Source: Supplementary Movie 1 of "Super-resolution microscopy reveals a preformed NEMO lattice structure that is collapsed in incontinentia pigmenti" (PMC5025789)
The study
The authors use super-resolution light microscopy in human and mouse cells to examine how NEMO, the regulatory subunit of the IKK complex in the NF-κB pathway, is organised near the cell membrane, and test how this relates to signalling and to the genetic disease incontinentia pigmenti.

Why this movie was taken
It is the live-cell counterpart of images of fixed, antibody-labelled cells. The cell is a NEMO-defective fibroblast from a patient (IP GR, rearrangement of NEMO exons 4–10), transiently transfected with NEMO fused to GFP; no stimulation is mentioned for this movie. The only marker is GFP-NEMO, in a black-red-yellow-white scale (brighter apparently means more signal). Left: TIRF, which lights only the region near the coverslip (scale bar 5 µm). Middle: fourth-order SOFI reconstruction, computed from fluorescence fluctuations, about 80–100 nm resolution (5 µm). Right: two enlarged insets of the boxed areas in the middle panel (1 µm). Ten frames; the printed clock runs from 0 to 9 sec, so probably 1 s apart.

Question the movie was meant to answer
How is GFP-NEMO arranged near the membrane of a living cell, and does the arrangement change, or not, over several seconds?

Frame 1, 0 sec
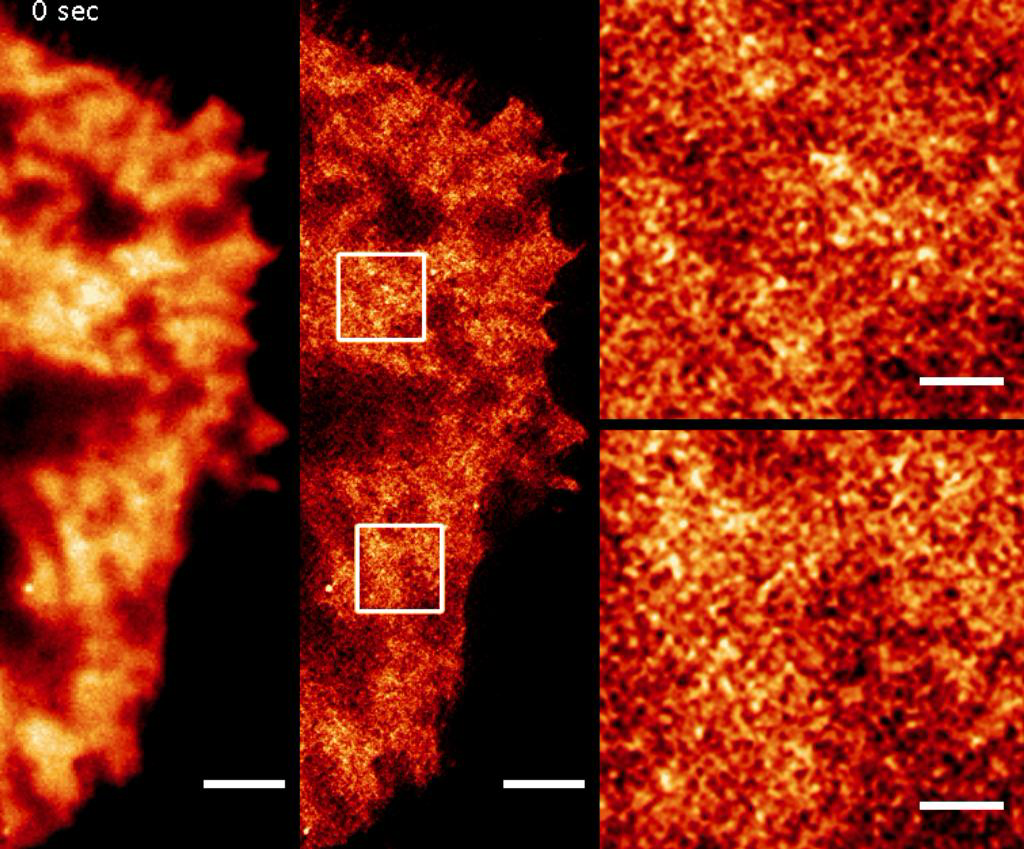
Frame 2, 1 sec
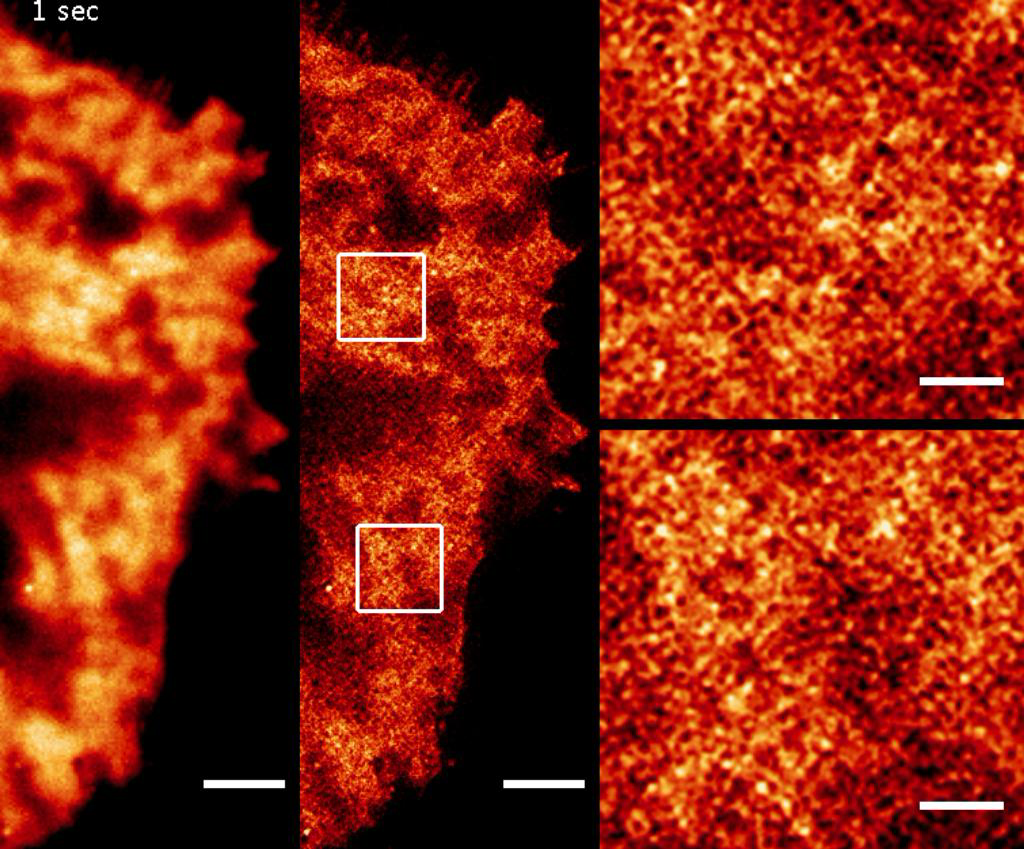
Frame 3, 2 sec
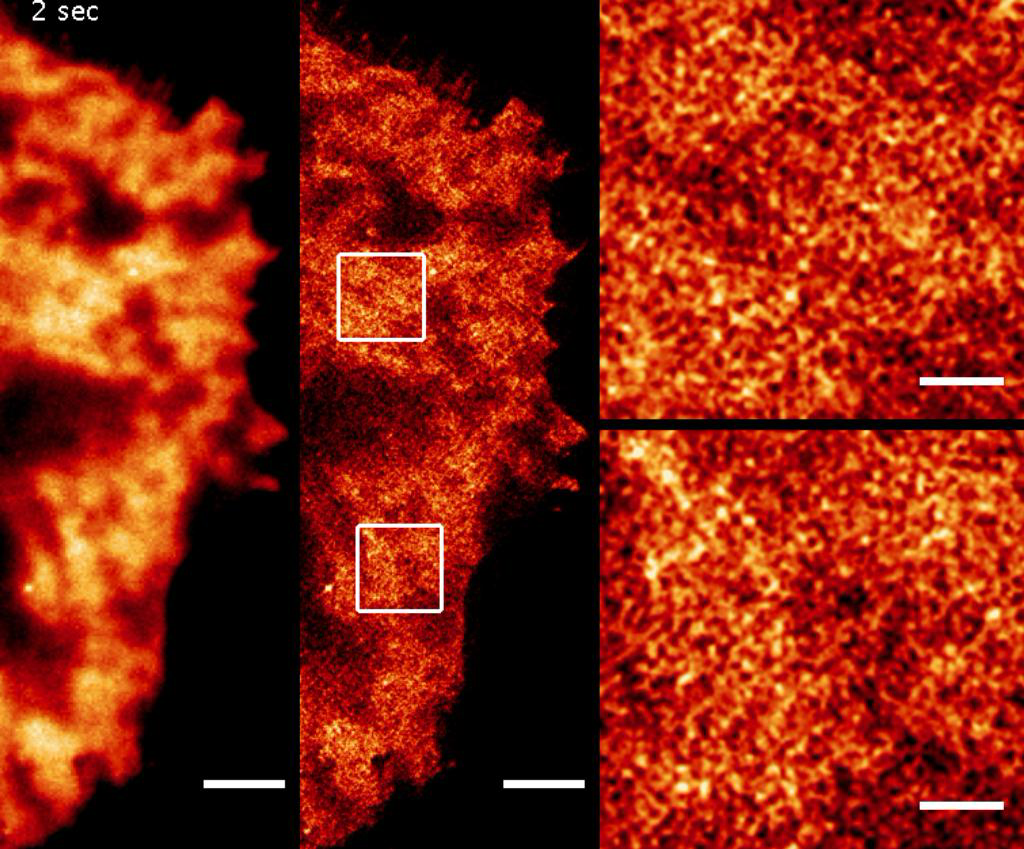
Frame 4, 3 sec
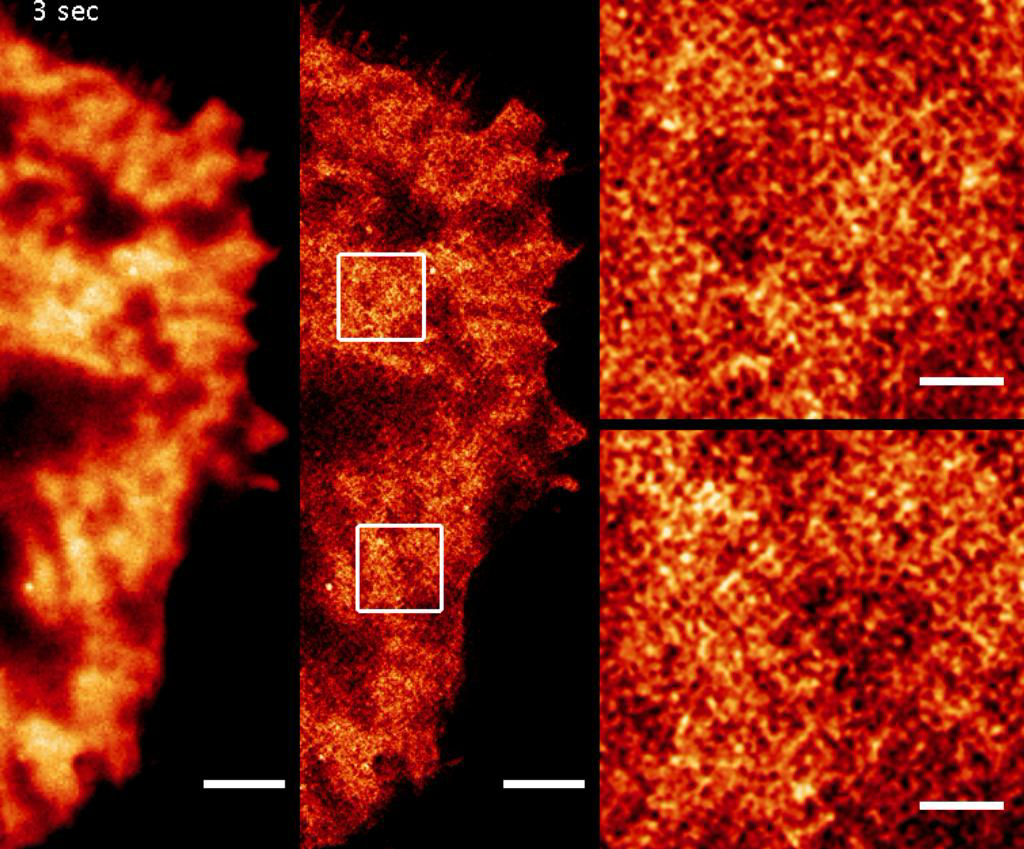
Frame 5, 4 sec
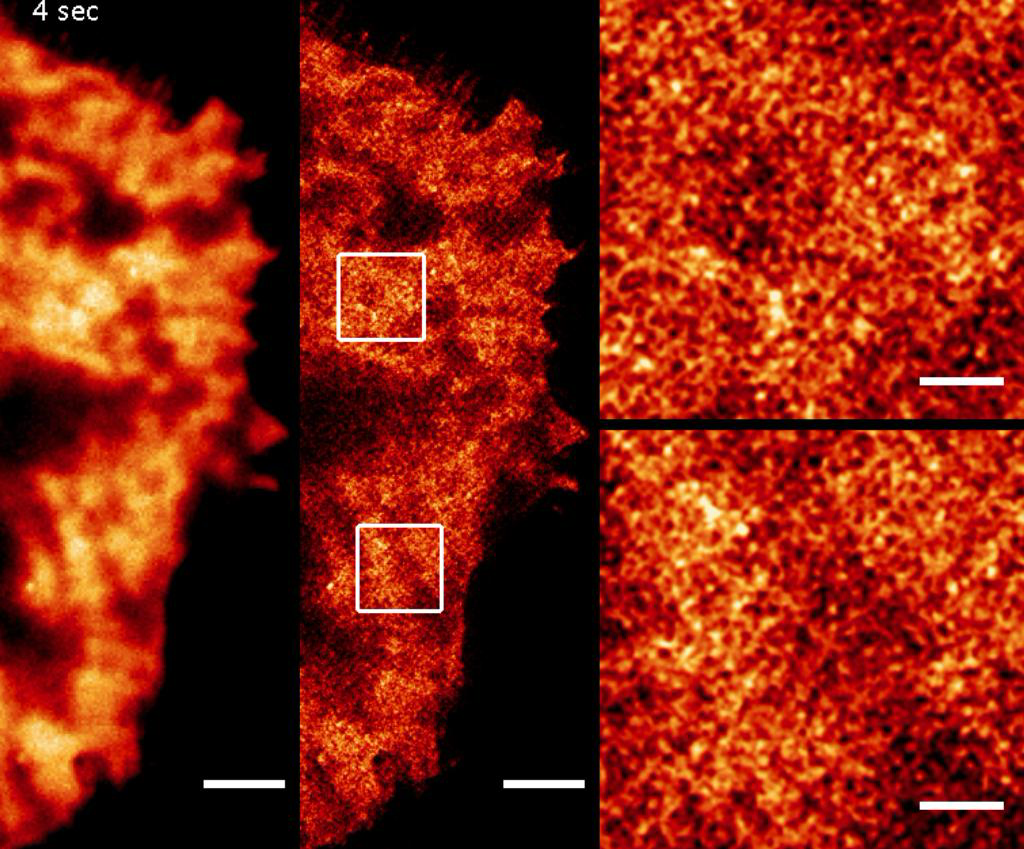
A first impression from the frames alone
The fine network-like NEMO pattern does not survive one second, while coarser NEMO-rich and NEMO-poor zones do. Seen: short curved segments and gaps are redrawn between every pair of frames, and the longest chains (upper area at 5 sec, strands in the lower area at 2 sec) cannot be traced one frame later. Zones wider than about half a micrometre persist from 0 to 9 sec. Established: a cytosolic protein complex can diffuse well beyond 100 nm in a second, and high-order SOFI is noisy when few camera frames are used. Inference: the resting pool is either mobile NEMO plus reconstruction noise or a lattice that rearranges within a second. These are very different biological states, and a network-like look in any single frame cannot separate them.

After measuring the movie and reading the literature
NEMO's fine live pattern is redrawn every second
In the one live cell filmed, the fine net-like pattern of the signalling protein NEMO is almost completely redrawn every second while larger bright and dark zones stay put, and the movie cannot tell image noise, which is the likelier cause, from a real net that rebuilds itself.

NEMO is proposed to form a pre-assembled lattice in resting cells. The fixed-cell evidence is dSTORM with its own controls and is not tested here. This movie, one transfected cell over ten seconds, is the only live super-resolution evidence I found, and the authors take it to show a 'highly dynamic' structure.

The decisive tests could not be run: split-half reconstruction of raw frames, free GFP, a non-binding mutant, fixed GFP-NEMO. The cause therefore stays untested.

What is seen is clear. In 2 of 2 insets the fine pattern has almost no memory after one second: mean correlation is 0.01-0.03 over 9 of 9 pairs, with only 2 of 18 pairs above the shifted-copy limit in the 4-8 pixel band. A persistent part of 1-3% is possible in the upper inset. Of the largest chains, 6 of 90 overlap bright pixels by more than half one second later. Zones of about a micrometre keep correlations near 0.8-0.9 for nine seconds. Drift and local shifts do not explain the loss, and a bright speck remains in place for seven frames.

What it means is less clear, as the first reader said. Noise is my best guess. Frames average out almost like independent draws, and random fields with the same spectrum reproduce the net-like shapes and longest chains, although real frames have a slightly shorter total skeleton. GFP hardly fluctuates in this medium by the authors' own account, and another group needed 1,000-5,000 frames for fourth-order SOFI.

One measurement goes against this. The second-to-second change in the SOFI panel matches the ordinary TIRF panel of the same second, 0.43-0.63. In toy simulations, pure photon noise under plain fourth-order SOFI does not do that (at most 0.11), while a lattice redrawn each second does. Noise does so only through an SRRF-like, intensity-weighted reconstruction, which the legend does not state. The match cannot decide between these.

A stable lattice holding all NEMO is disfavoured, since it would keep 0.29 or more. A stable lattice holding about 10% of NEMO would be invisible under plain SOFI.

The coarse zones resemble TIRF brightness (0.87) and may reflect cell-coverslip distance rather than NEMO enrichment.

The short life of the pattern is already in the source paper, as biology. What is added is a number for it in one cell, and the point that this movie alone does not establish a live lattice or its dynamics. I give a genuinely sub-second lattice about one in six.

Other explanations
(A) A real lattice that rearranges within 1 s (the paper's view; about 18%). For: the same-second SOFI-TIRF match in plain-SOFI simulations. Against: needs a lattice frozen for most of each second and then replaced, otherwise it would blur (inference); surrogates reproduce its shapes.
(B) Fast-moving NEMO assemblies or density fluctuations without a lattice, truly recorded (about 17%). For: same evidence as A. Against: mobility not measured. Freely mobile NEMO can also be the smooth background under the noise account; these overlap.
(C) A stable lattice as the main component (under 5%). Simulated static lattices holding all NEMO keep 0.29 or more, and 30% keep 0.04-0.05 in the finest band and 0.12-0.15 in the next (plain SOFI) or 0.9 (SRRF-like). The movie has 0.026 and 0.14, so a stable minority is NOT excluded: with 10% of NEMO plain SOFI gives only -0.01 to 0.02.
(D) Drift or local shift (under 3%): shift and patch searches equal controls; a speck stays for 7 frames.
(E) Coarse zones as membrane-coverslip distance or thickness rather than NEMO enrichment: untested with one colour. SOFI and TIRF mean images correlate 0.87 (box outlines included).

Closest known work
Nearest: PMC5025789 (source, opened): same movie, already calls the structures highly dynamic. Left as new: only numbers for the loss within 1 s, the persistence of coarse zones, and that noise was not ruled out.
PMC5187410 (passages): split-half FRC and frame-number limits for SOFI; same principle, different protein.
PMC4990649 (passages): SRRF; noise makes radiality peaks uncorrelated in time; live GFP at 100 frames/s to 1 frame/s. NEMO not discussed in passages read.
PMC9402427 (passages): stimulated NEMO foci recover with half-times of about 11 s (IL-1) and 20 s (TNF); a different state.
PMC9889916 (passages): cites the lattice and supports the model; no live test of it in the passages read.
PMC5585228, PMC5700985: abstracts only. No reanalysis of this movie found in 8 searches.

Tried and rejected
My earlier claim that a stable lattice keeps at least 0.3 was too wide: it holds only when all NEMO is in the lattice. My earlier use of the same-second TIRF match as evidence for noise is withdrawn: a redrawn lattice gives it too. Coherence falls to 0.04 at 234 nm, but TIRF could not carry such detail anyway, so this does not count. A check's 0.21 in the finest band came from box outlines; masked value 0.026. Repeated frames: none. A check returned nothing and was rerun as a check. Bleaching is mild (display TIRF 320 to 290).

